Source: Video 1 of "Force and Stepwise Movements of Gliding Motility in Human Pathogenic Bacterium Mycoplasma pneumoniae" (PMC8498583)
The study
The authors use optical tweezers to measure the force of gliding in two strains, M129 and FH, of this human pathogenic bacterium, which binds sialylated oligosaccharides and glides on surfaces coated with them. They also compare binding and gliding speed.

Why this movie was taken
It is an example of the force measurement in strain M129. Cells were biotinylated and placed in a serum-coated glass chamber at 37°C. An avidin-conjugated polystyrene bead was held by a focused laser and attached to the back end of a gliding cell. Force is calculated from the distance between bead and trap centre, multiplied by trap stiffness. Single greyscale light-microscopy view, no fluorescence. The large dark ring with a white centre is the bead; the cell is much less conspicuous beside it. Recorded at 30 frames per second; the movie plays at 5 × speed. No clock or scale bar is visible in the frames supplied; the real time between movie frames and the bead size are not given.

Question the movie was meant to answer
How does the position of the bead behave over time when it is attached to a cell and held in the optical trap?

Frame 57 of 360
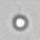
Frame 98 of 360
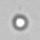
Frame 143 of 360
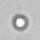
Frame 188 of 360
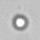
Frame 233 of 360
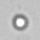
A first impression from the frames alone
The probable cell front keeps advancing after the bead has almost stopped, so front and rear stall at different times. Seen: the bead gains only about 0.6% of its diameter between frames 98 and 233. Over the same time the smudge moves several percent of a bead diameter farther out, so the gap widens, and it then steadies. Known: mycoplasmas lack a cell wall, and trap-tethered M. mobile cells elongate under tension (PMC4937208). Inference: the attachment organelle may still glide while a soft body, linker or short membrane tether lengthens behind it at nearly constant load. If so, a flat bead trace does not by itself mean that the feet have stalled, and only the stretch after about frame 233, when both are still, is good evidence of stall. A freely extending tether is less likely, because the front also stops. Caution: the smudge is weak, and the bead's bright halo hides its rear edge.

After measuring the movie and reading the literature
Towed bead under-reports one bacterium's advance
In one gliding Mycoplasma pneumoniae cell, the faint spot that is probably the cell moved roughly three to five times farther than the laser-held bead it was pulling as both slowed, but there is no clear evidence that the two stopped at different times.

A Mycoplasma pneumoniae cell tows a bead against a laser trap, and force is read from the bead. The first reader saw the faint spot ahead of the bead continue forward after the bead had nearly stopped, and proposed that front and rear stall at different times.

What does not hold comes first. Different stall times are not shown. With a bootstrap that allows for slow noise, the spot's centroid relaxes 35 frames later than the bead (-1 to 113) by one bead tracker and 9 frames (-42 to 75) by the other. The bead had not stalled at frame 98; about 15% of its travel remained. Nor does the late pattern repeat in the one other force movie, of strain FH: there the gap did not widen from frame 61 to 141 although the bead advanced.

The movement itself is real in this one cell (1 of 1 of strain M129). Between about frames 98 and 233 the bead advances 0.14-0.17 px, 1% of its diameter. The spot's far edge advances 0.5-0.6 px, its centroid 0.55 px and its near edge 0.76 px, so the gap grows by about 3% of bead diameter. Ring and halo stay the same size. When I re-encoded a synthetic movie with steps estimated from the movie itself, a fixed spot stayed fixed and a spot moved by 0.6 px was recovered at 0.44-0.60 px. The spot therefore outran the bead about three to five times, with a range of two to six by method.

The plain reading is a compliant, possibly slowly yielding connection between motor and bead. Body stretch, a shifting contact and rolling of the bead all fit, and none is tested. The visible spot shifts and is not seen to lengthen, and that it is the cell front is an inference. In the FH movie the bead dropped back 0.28 px in one frame and the bright feature ahead did not drop back; it moved outward about one pixel over the next tens of frames. A gap that opens after load falls is not a simple spring, but the feature's brightness doubled, which confounds its edge.

The paper plots only bead-derived force. Fig 2B shows a cell ahead of the bead at 180 s without comment on the gap; Figs 1, 4 and 6 do not address it. Elongation of M. mobile under tension in a similar assay is published (PMC4937208). What is left as new is a one-cell measurement of known softness. The stall force is unaffected, because it depends on bead displacement alone (inference); what could mislead is reading bead displacement as cell displacement.

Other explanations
Rivals overlap. (1) Bead rolls or contact peels. For: a trap resists rotation little (established knowledge); feature emerges from under the bead; both its edges shift. Against: nothing marks rotation. 0.3. (2) Soft body lengthens behind the front. For: M. mobile elongates in a similar assay. Against: visible part does not lengthen; the rear is under the halo. 0.3. (3) Plain series spring, no creep. For: smudge follows bead with slope 3.2-4.7, time constants overlap. Against: time trend -0.12+-0.05 to -0.15+-0.04 px per 100 frames for the centroid (ordinary errors). In the FH cell the gap did not widen as load rose (61-141) and widened after load fell. 0.2. (4) Organelle keeps gliding after the bead stops. For: most lag estimates are positive. Against: intervals include zero; bead still had about 15% of its travel left at frame 98. 0.15. (5) Halo, focus or codec. For: weak signal, block edge through the smudge, coarse coding distorts edges. Against: stable ring, estimated-codec test. 0.1. (6) Cell tilt or roll changing contrast. For: contrast has opposite sign in the two movies; FH brightness doubles. Against: main smudge depth steady at 8-9 grey. 0.2.

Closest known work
Nearest: PMC4937208 (opened in passages). M. mobile, avidin bead in a trap, glass moved under starved cells; states that the cell body elongated under tension, ascribes a slow bead movement after a stage step to elongation, and shows the stretched cell as a white spot. Same: wall-less cell in series with a trapped bead, soft. Differs: species, external pulling. Left as new: only a single-cell measurement that a self-propelled M. pneumoniae cell outruns its bead near stall. PMC4923136 (opened in passages): review; attachment organelle can detach and glide alone in P41 mutants; no load measurement. PMC8498583: source. Other hits seen only as titles and openings; none nearer.

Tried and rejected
Focus or halo drift: flat in side and back sectors. Tracker biased by cell: rear-only tracker agrees. Repeated frames: none. Codec: JPEG simulation good at quality 75-90, bad at 30-50; with steps estimated from the movie, a fixed smudge stays fixed. Gaussian fit unstable where smudge meets halo. Lag of 15-30 frames from within-bin bootstrap: withdrawn as evidence, because the autocorrelation-safe bootstrap includes zero. Before about frame 70 the smudge is too faint or hidden. Exact coincidence of slip and gap opening in Video_2 is not claimed: break points 143-144, but brightness is uneven until about frame 153 and then keeps rising. After the slip its half-edge is not monotonic (10.56, 10.84, 11.07, 10.31), so no ratio is claimed there.

